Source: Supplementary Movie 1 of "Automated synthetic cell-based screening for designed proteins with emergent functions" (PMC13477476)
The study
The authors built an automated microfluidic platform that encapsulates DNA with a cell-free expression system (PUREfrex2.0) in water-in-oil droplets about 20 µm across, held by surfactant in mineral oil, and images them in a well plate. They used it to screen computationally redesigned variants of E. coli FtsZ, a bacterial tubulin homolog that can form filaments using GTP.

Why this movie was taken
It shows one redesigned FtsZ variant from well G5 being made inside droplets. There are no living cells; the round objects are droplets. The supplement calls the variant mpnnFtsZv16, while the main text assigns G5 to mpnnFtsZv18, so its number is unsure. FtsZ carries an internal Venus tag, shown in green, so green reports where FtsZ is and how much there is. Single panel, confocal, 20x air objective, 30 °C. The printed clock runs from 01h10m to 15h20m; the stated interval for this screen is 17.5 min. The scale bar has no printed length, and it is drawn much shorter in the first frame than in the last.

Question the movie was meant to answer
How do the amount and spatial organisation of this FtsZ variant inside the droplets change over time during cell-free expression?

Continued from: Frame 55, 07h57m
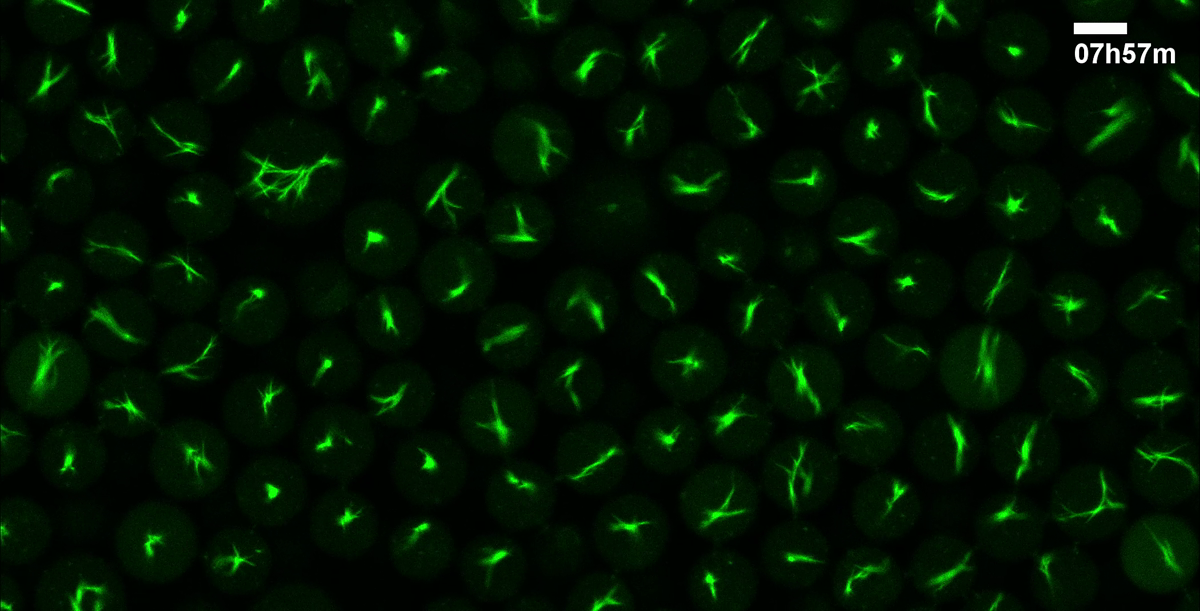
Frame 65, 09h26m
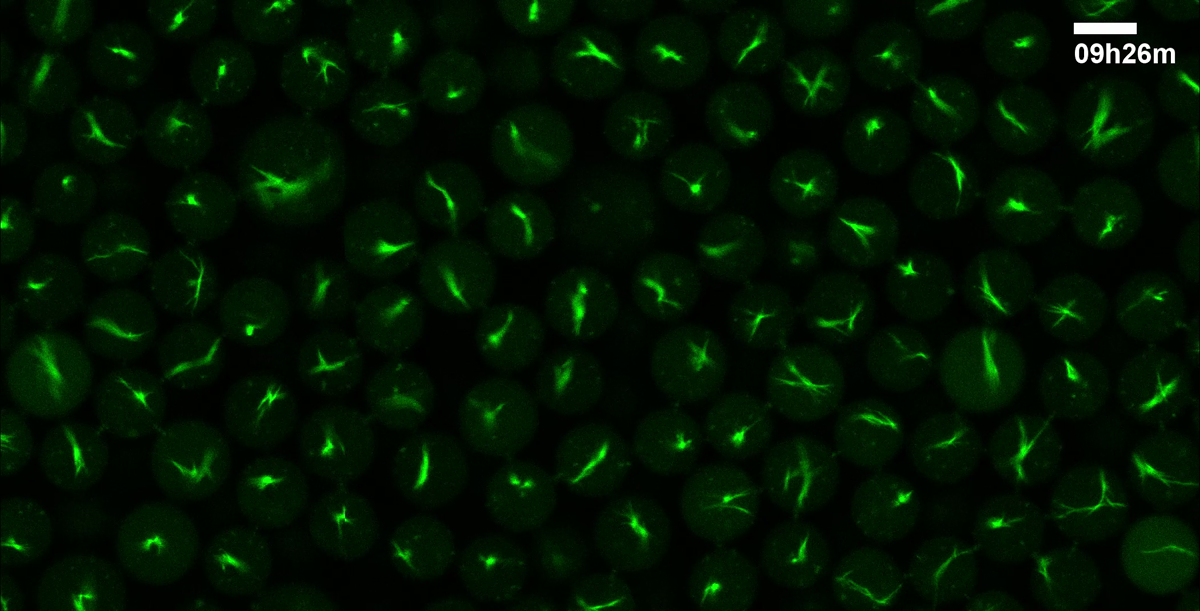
FtsZ-Venus begins to leave its bundles. The share of each droplet's signal held in bundles falls from about 35% at 7 h 57 min to about 25% at 9 h 26 min, while lumens brighten by more than a tenth and total signal hardly changes, so protein is probably being released rather than bleached. Specks also keep multiplying.

Most bundles still tumble as units. The small droplet below and right of the fused one, whose bundle had vanished, shows a star by 8 h 15 min and keeps an assembly thereafter, supporting departure from the optical slice. In the bright large droplet at the lower right, a long strand shortens at 8 h 33 min, appears as a spot at 8 h 51 min, then is long again by 9 h 08 min in a new direction, though thinner.

The Y-shaped bundle holds its pose until 8 h 51 min, then turns and appears as a curved strand by 9 h 26 min. Its lower end stays at the point where the droplet meets its neighbour, so the bundle probably swings about an end that is attached or wedged there.

The fused droplet's mesh blurs into a denser mass after 9 h, probably by tilting or moving out of focus, though loosening or partial collapse is possible.

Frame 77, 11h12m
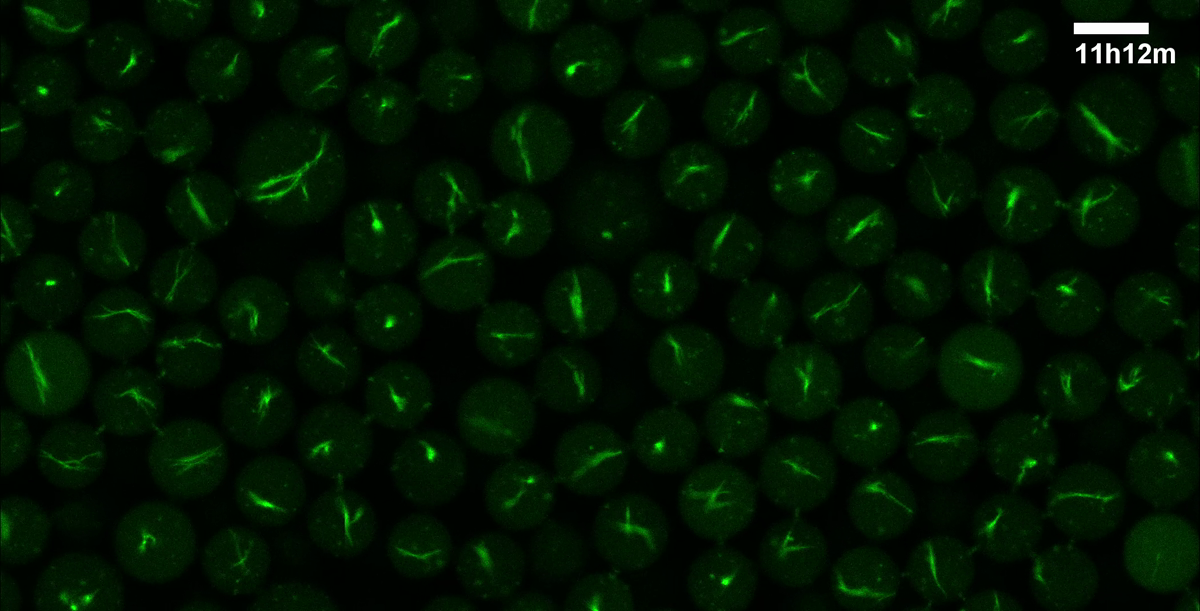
FtsZ-Venus keeps moving out of its bundles into the lumen. Between 9 h 26 min and 11 h 12 min the share of signal held in bundles halves, to about 12%, and bundles look thinner and dimmer, while lumens brighten by nearly a fifth and small specks become more numerous. Total signal falls by only a few per cent, so most of what the bundles lose reappears as dispersed protein. Droplet outlines and the dark oil stay constant, which makes a focus or display change an unlikely cause. Slow shedding of filaments or subunits would do this, probably if GTP runs low or its hydrolysis products build up.

The bright droplet in the lower right corner is the clearest case: its strand turns, appears as a spot at 10 h 19 min, is lost at 10 h 37 min, and returns only as a thin, faint strand in a bright lumen. Turning can hide a bundle for one time point, but would not explain a thinner one on its return.

The fused droplet's mesh sharpens, blurs at 10 h 01 min, then opens by 10 h 19 min into a long branched tree that persists to 11 h 12 min. That argues against the lasting collapse I considered last time; tilting and flexing of a connected network fit better. Its branches are thinner by then, so it too may be losing filaments.

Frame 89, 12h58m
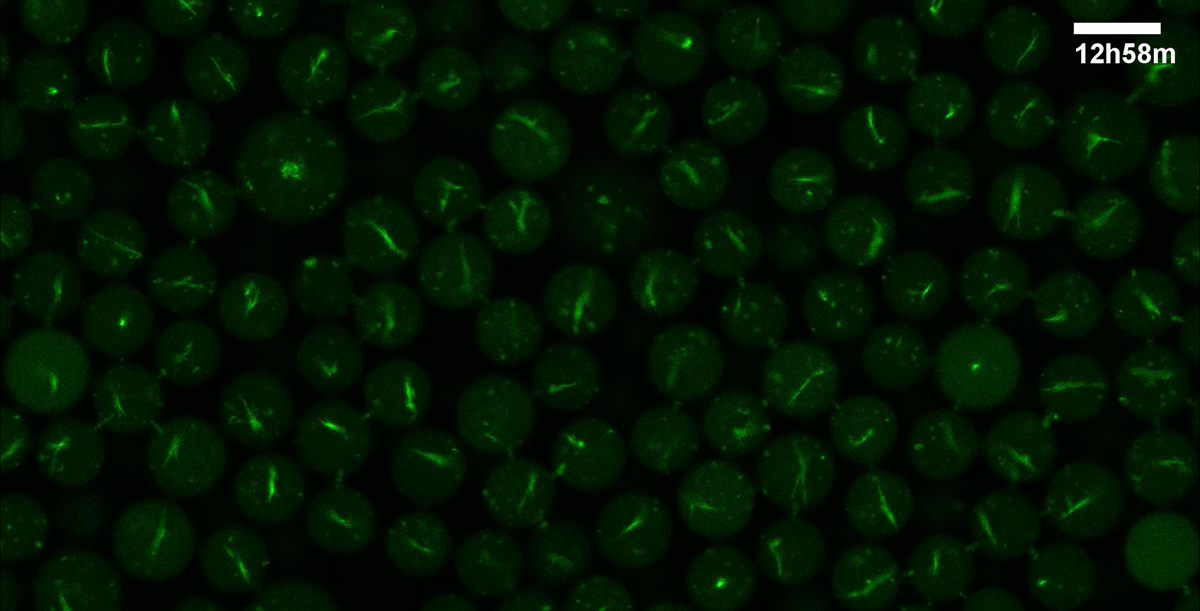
FtsZ-Venus continues to leave its bundles. Their share of the signal drops further, from about 12% to 7%, and they become dimmer and often shorter, while lumens brighten slightly and small specks grow more obvious in the lumen and near the edges. Photobleaching alone would dim bundles and lumen together and add no specks, so release fits better. Falling GTP is one possible cause. Another is phosphate build-up, which has been proposed to lower free magnesium in PURE reactions (PMC11744923); low magnesium raises the concentration FtsZ needs to assemble (PMC4752323). Neither was measured here. The specks began before the bundles shrank, so they need not all be bundle fragments.

The bright lower-right droplet stays smooth and strandless from 11 h 30 min onward, longer than its earlier absence, so its bundle has probably dissolved. The two other bright large droplets still show strands or spots, so loss is uneven.

The fused droplet's tree remains long until 12 h 05 min, shortens by 12 h 23 min, and is a compact tangle amid specks by 12 h 58 min. Tilting could produce the compact view, though some breaking up is possible. Elsewhere, surviving bundles still tumble.

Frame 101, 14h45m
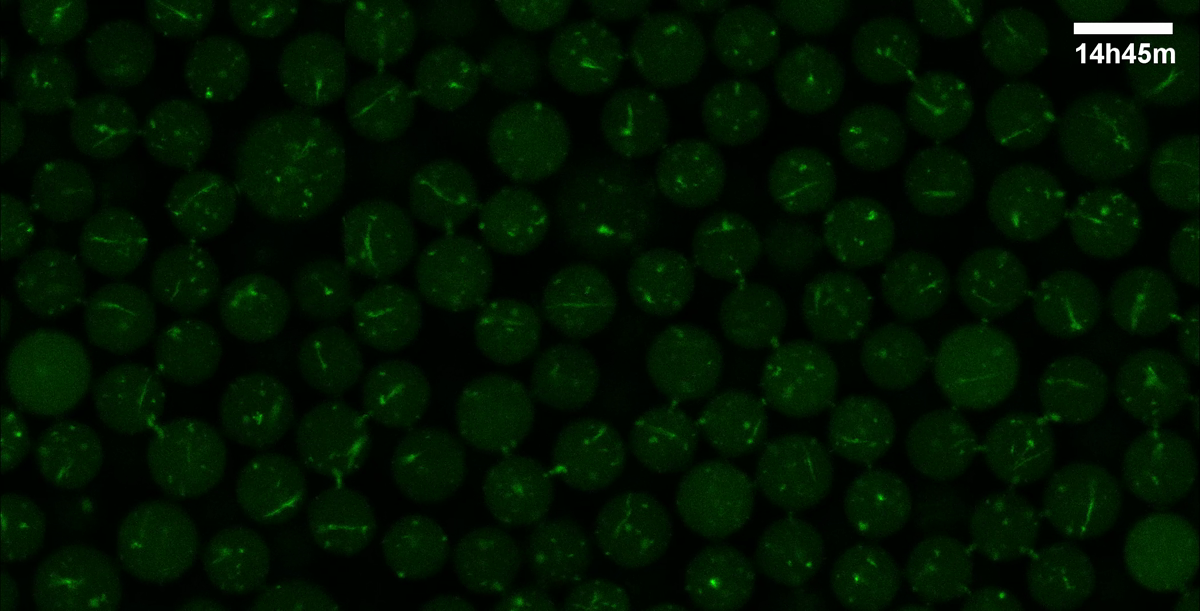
FtsZ-Venus continues its slow move out of thick bundles into thinner strands, dispersed protein and specks. By 14 h 45 min bundles hold only a few per cent of the signal in most droplets, many are thinner, dimmer or in pieces, and several larger droplets that held a clear bundle at 12 h 58 min look nearly smooth. If GTP were running low, filaments should release subunits into the lumen. The growing number of specks could be fragments, aggregates of released protein, or further growth of the specks that appeared before the bundles shrank.

The fused droplet corrects me: its network was again a long, branched bundle by 13 h 16 min, so the compact tangle was mostly a viewing angle. It then swings toward the boundary, appears as an arc there at 14 h 09 min and splayed at 14 h 27 min, and only specks and short pieces remain at 14 h 45 min. One such view cannot prove breakup.

The bright lower-right droplet stays smooth, supporting dissolution. The bright left droplet's strand fades after 13 h 34 min and is missing in the last two time points, while the third still holds faint strands.

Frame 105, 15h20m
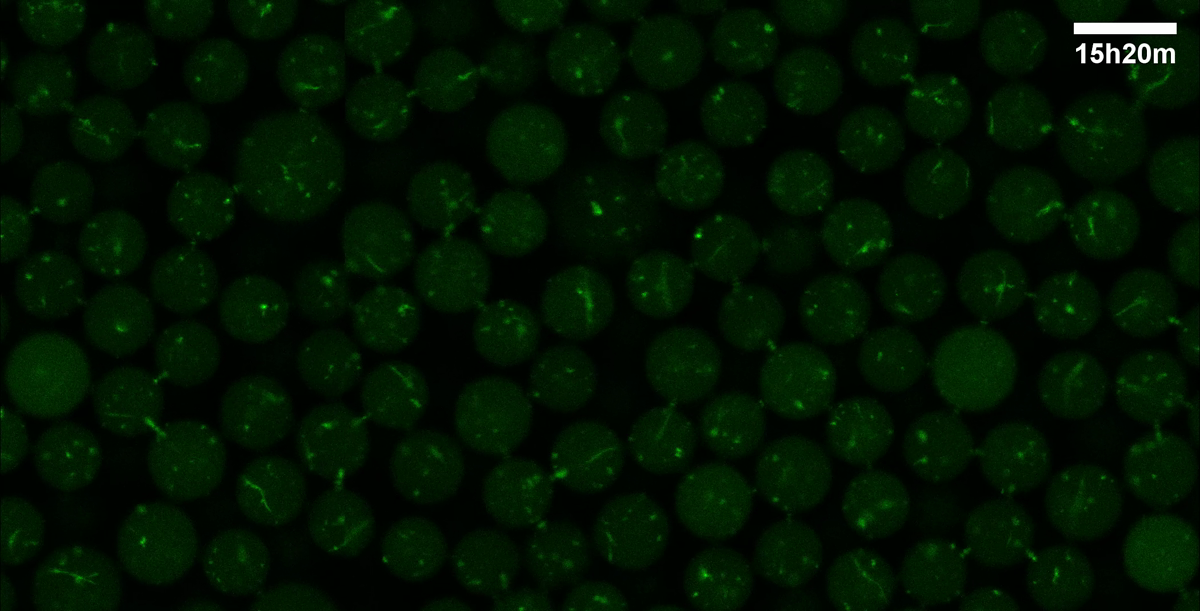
FtsZ-Venus ends the movie mostly dispersed, with specks and a few thin strands in place of thick bundles. The last bright large droplet to hold a strand shows only a faint one at 15 h 02 min and looks smooth by 15 h 20 min, so all three now lack visible bundles. Dissolution is likely in the two that have stayed smooth longer, but one view leaves the third open.

The fused droplet holds specks and short, thin branches at all three time points, so its network has more likely broken up than merely tilted. Loss is not complete, however. Just above the third bright droplet, a neighbour shows only spots at 15 h 02 min, then a multi-armed bundle, so some specks are probably bundles seen end-on.

The dispersed FtsZ-Venus is now about two and a half times as bright as when bundles first formed, yet it no longer assembles, so the conditions for assembly, not the supply of protein, have probably changed. Falling GTP would explain that, but was not measured. Overall, this variant accumulates, polymerises and bundles within hours, then largely disassembles, without forming a clear, lasting ring.

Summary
Each droplet is a closed reactor in which PUREfrex2.0 makes an FtsZ variant from DNA, and the Venus tag reports where it goes. At 1 h 10 min FtsZ-Venus was faint and evenly dispersed. By 1 h 46 min signal had risen and many droplets held specks and streaks; by 2 h 03 min they held longer bundles. This order fits filament assembly above a critical concentration, followed by lateral bundling. By about 3.5 h most droplets held one or a few thick, often branched bundles over dim lumens, and the last large, diffuse droplets had followed by 4 h 43 min. Until about 8 h bundles persisted and many tumbled, so outlines changed more than amount did; small specks began to appear from about 6 to 7 h. From about 8.5 h protein left the bundles: their share of the signal fell from about 35% to 12% by 11 h 12 min and to a few per cent by the end, while lumens brightened. By 15 h 20 min diffuse protein, specks and thin strands dominated, although a few bundles survived. Exhausted GTP is a probable cause, but it was not measured.

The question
The movie answers the spatial part clearly and the amount reasonably well. FtsZ-Venus goes from dispersed (1 h 10 min) to streaks and bundles (1 h 46 min to 2 h 03 min), then to long-lived branched bundles (4 h 43 min to 7 h 57 min), then progressively back to diffuse signal with specks and thin strands (from about 8.5 h to 15 h 20 min). No clear, lasting ring forms. Mean droplet signal reaches about 70% of its maximum by 3.5 h, climbs slowly until about 8.5 h, and ends roughly a tenth lower. Most of what the bundles lose reappears in the lumens, so the late change is mainly redistribution. Totals remain approximate, because the brightest bundles are clipped in the display, one optical slice misses tilted bundles, and bleaching was not controlled. Without a wild-type or no-DNA comparison, the movie cannot say what the redesign changed.

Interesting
First, larger droplets assembled later. Among 71 droplets followed, the largest quarter lagged the smallest by about one time point although their early signal was similar, and two large, bright-lumen droplets were the slowest. Nucleation at the interface, or an inhibitor or composition that varies with size, could cause this. The trend is moderate, the cause a guess. Sizing droplets with a volume dye and varying the surfactant would test it.

Second, bundles dissolve although dispersed FtsZ-Venus ends about two and a half times brighter than when bundles first formed; three bright, large droplets look smooth at 15 h 20 min. The threshold for assembly has therefore probably risen. GTP loss could do this, and so could falling free magnesium: phosphate build-up has been proposed to sequester it in PURE (PMC11744923), and FtsZ needs a higher concentration to assemble when magnesium is low (PMC4752323). I am confident of the change, not the cause. Adding GTP or magnesium late, or using a GTPase-deficient variant, would separate these.

Third, small bright spots and short bridges build up where neighbouring droplets meet. Almost none outshine the lumens before about 6 h, but more than 40% of the contacts followed do by the end, and one bundle kept its end at such a contact for hours while its free end swung. Specks inside the lumens also appear before bundles shrink, so they are not simply fragments. FtsZ-Venus may collect at contacts or leak into surfactant structures. In the paper's second movie FtsZ forms ring-like bundles at contacts between stacked droplets, but there with ZipA. A Venus-only control, a surfactant dye and mixed populations carrying two differently labelled proteins would test this.

